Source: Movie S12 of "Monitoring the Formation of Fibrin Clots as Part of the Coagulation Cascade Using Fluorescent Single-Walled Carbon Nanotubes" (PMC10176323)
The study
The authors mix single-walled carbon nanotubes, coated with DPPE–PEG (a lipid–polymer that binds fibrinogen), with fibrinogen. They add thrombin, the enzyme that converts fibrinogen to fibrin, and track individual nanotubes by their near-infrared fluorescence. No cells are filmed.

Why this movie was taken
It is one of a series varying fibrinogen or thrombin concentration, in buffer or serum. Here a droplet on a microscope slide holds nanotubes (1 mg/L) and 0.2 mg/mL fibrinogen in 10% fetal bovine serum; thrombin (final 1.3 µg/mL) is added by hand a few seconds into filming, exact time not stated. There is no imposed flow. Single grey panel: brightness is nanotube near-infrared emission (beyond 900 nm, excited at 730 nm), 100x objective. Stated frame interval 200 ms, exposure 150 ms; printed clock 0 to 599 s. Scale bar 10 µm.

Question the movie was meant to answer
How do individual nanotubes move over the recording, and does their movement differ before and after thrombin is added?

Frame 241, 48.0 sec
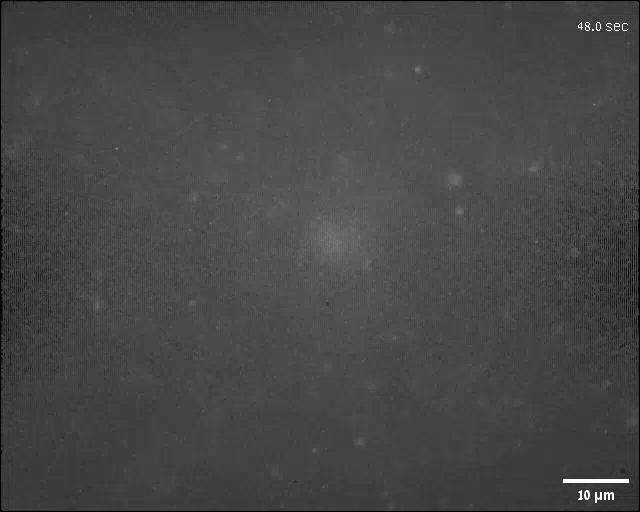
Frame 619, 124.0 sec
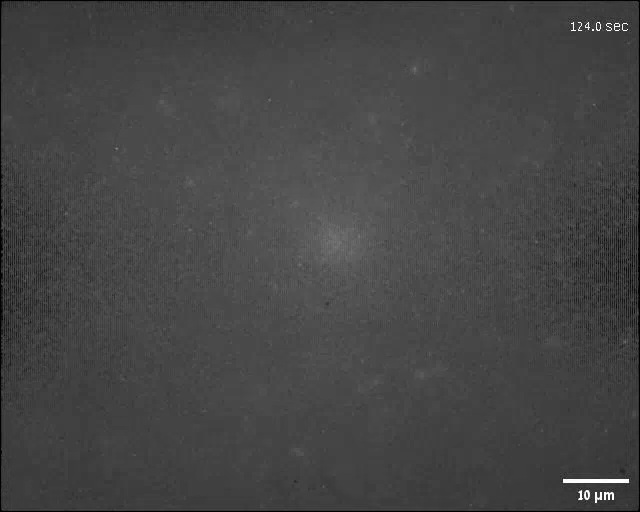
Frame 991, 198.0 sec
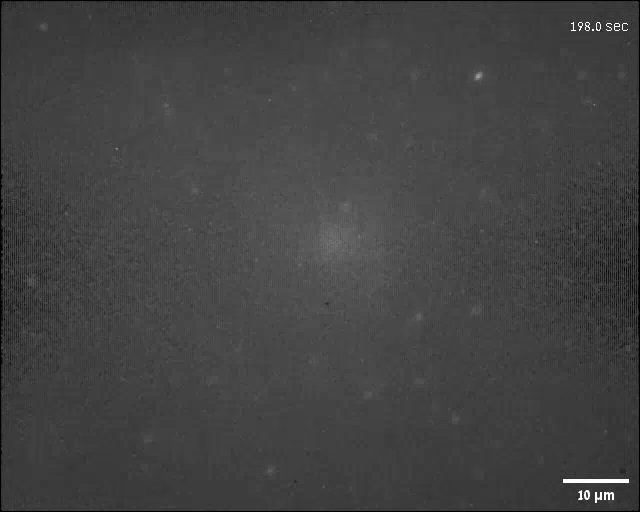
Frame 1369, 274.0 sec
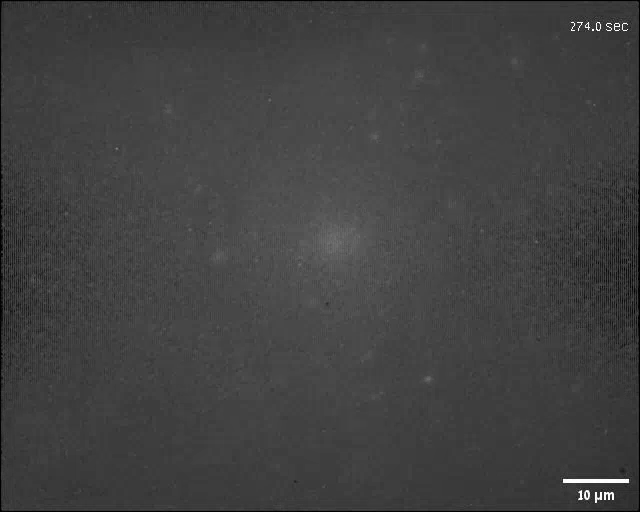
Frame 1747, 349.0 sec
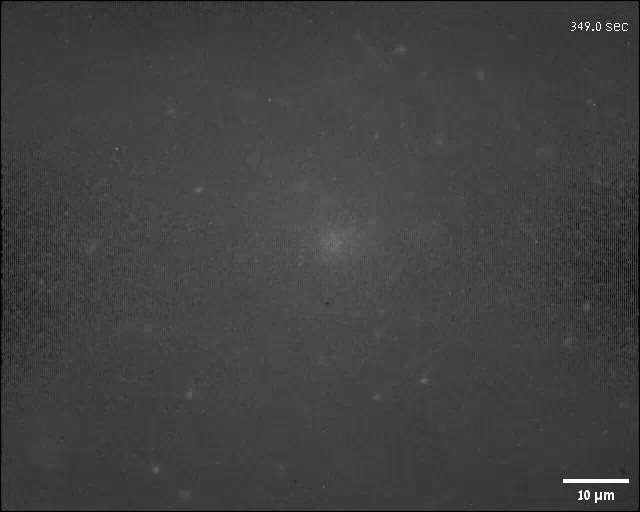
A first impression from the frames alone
The nanotubes split into held and free populations that coexist for over nine minutes without a field-wide gel. Seen: no nanotube keeps its place before about 43 s. Afterwards a subset recurs within about 0.5 µm over minutes. Neighbours a few micrometres away still appear and leave, with roughly 2 µm steps per second where they can be linked. Established: a space-filling fibrin mesh that binds the coating should restrain most nanotubes. Inference: fibrin may have formed as separate islands or a very sparse network, leaving liquid gaps. Limits from low fibrinogen or serum inhibition of thrombin would fit. Adsorption to the slide beside free liquid would look the same. If the islands are real, nanotube probes could report sub-gel fibrin clusters that bulk clotting assays miss.

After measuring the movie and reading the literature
Clotting droplet holds some nanotubes, leaves others free
In this one movie of eight analysed, after thrombin is added to a dilute fibrinogen droplet about half of the bright nanotube sightings come to be at lasting spots while others, micrometres away, keep moving for nine minutes; what holds them, fibrin or the glass, was not tested.

Two limits come first. No movie images fibrin, focal height or a thrombin-free droplet, so what holds the nanotubes is untested. And the mixed state is seen in 1 of 8 movies analysed.

In this droplet of 0.2 mg/mL fibrinogen in 10% serum, thrombin was added at 23 s. The split is real here. Just after addition a bright spot is almost never found at the same place later. From about 45 s the excess chance of finding it again within 0.4 um one second later climbs steadily, to 0.48 in the last 150 s, and 0.41 at 15 s. Steps form two groups, and adding a held population improves the fit strongly in all four windows after 60 s. Artificial fixed spots placed in the pre-thrombin frames are recovered, so held tubes were not simply hidden there. Whether the free tubes themselves slow is unsettled: one fit says they fall to 0.24 um2/s, another, blind to small steps, says they stay at 0.9-1.6.

The dose pattern is not clean. Ten times less thrombin (S11), or ten times less fibrinogen at higher thrombin (S8), gives essentially no held spots; ten times more of both (S10) gives mostly held spots. Yet S9, with ten times more thrombin and the same fibrinogen, shows none, and the PBS match (S7) slows with almost none. Each condition is one movie.

Held spots are not all still. Three of 24 crept 1.4-2.8 um; jitter fell at 17 of 23 and rose at 6. Their drift was not fully shared, but this rests on 3-8 sites per interval, and one site sharpened while another blurred. This leans towards soft fibrin over bare glass. Late sites are nearly still and share a shift, so glass, or fibrin on glass, stays possible at about one in three. 'Separate islands' is not supported: held spots are not clustered, and free spots appear within 1-2 um in projection, although bright free spots are somewhat scarce at 2-6 um. A very sparse network fits better.

The paper plots this movie as a mean displacement that keeps rising more slowly (Fig 4e; Methods) and reads it as gradual slowing. A mean cannot show two groups. I did not recompute it, so how much of the decline is capture is unknown. Seven searches found no print report of this split, but trapped and mobile probes in a patchy gel is a familiar kind of result.

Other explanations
1. Nanotubes sticking to the slide, alone or on surface fibrin. About 35%. For: gradual accumulation beside free liquid; late common shift of about -0.36,-0.35 um, and jitter of 60-100 nm at several late sites; it explains S9 and S7 if their focal plane was away from the glass. Against: absent in S11 and S8 in the same serum, early non-rigid creep, unlike focus changes. Focal height is unknown in every movie, so it cannot be excluded.
2. One continuous mobility distribution that slows. About 7%. For: the joint-fit mobile D falls to 0.24 and some intermediate steps remain. Against: fit gain 147-206 for two populations. It describes S7 better, where one-component D falls from 2.06 to about 0.6-0.7.
3. Artefact (fixed pixels, repeated frames, brightness step). Under 3%. Fixed pixels masked; no repeated decoded frames; the brightness fall at 22-26 s occurs in all five serum movies with or without held sites; injected spots would have been seen before it.
4. Larger aggregates settling. About 5%. Held and free spots are similarly bright at threshold 6 (9.0 versus 8.0), though held are brighter at threshold 4 (8.3 versus 5.2).
Probabilities are my judgement.

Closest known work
PMC10176323 (source, opened) is nearest: the same movie, slowing reported as a mean plus three selected tubes. Left as new: the split into held and free spots with its time course, in 1 movie.
PMC6517517 (opened, matched passages only): particle tracking during gelation of PEG-acrylate scaffolds; probes go from free to restricted to arrested. Same: arrest as readout of gelation. Differs: synthetic gel, average slope, no coexisting held and free probes in the passages read.
PMC13483819 (opened, only a 2,669-character record, no matching passage): fibrin network structure versus fibrinogen and thrombin; no particle tracking in the abstract opening.
PMC3100350 (not opened, abstract opening): laser-tweezer local mechanics in set fibrin gels.
PMC10690152 (not opened, abstract opening): bead tracking in highly heterogeneous mucus.
Seven searches found no report of coexisting held and free fibrin-binding nanotubes. That trapped and mobile probes coexist in patchy gels is general knowledge of mine, not tested here.

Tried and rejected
Gel islands: no clustering and no sharp zone empty of free tubes. Simple dose order: S9 breaks it. First detector run returned no output; its looser hot-pixel threshold flagged too many pixels, so a stricter mask was used. Low-threshold recurrence before addition: in all five serum movies and gone at threshold 7, so taken as noise or fixed pattern. Whether free tubes slow is left open because two fits disagree. Several control fits are degenerate (absurd widths or D), so controls rest on recurrence and one-component D. Full-rate tracking not possible: only every 5th frame is decoded. My first draft said the published decline largely tracks the captured share; that was not measured and is withdrawn.

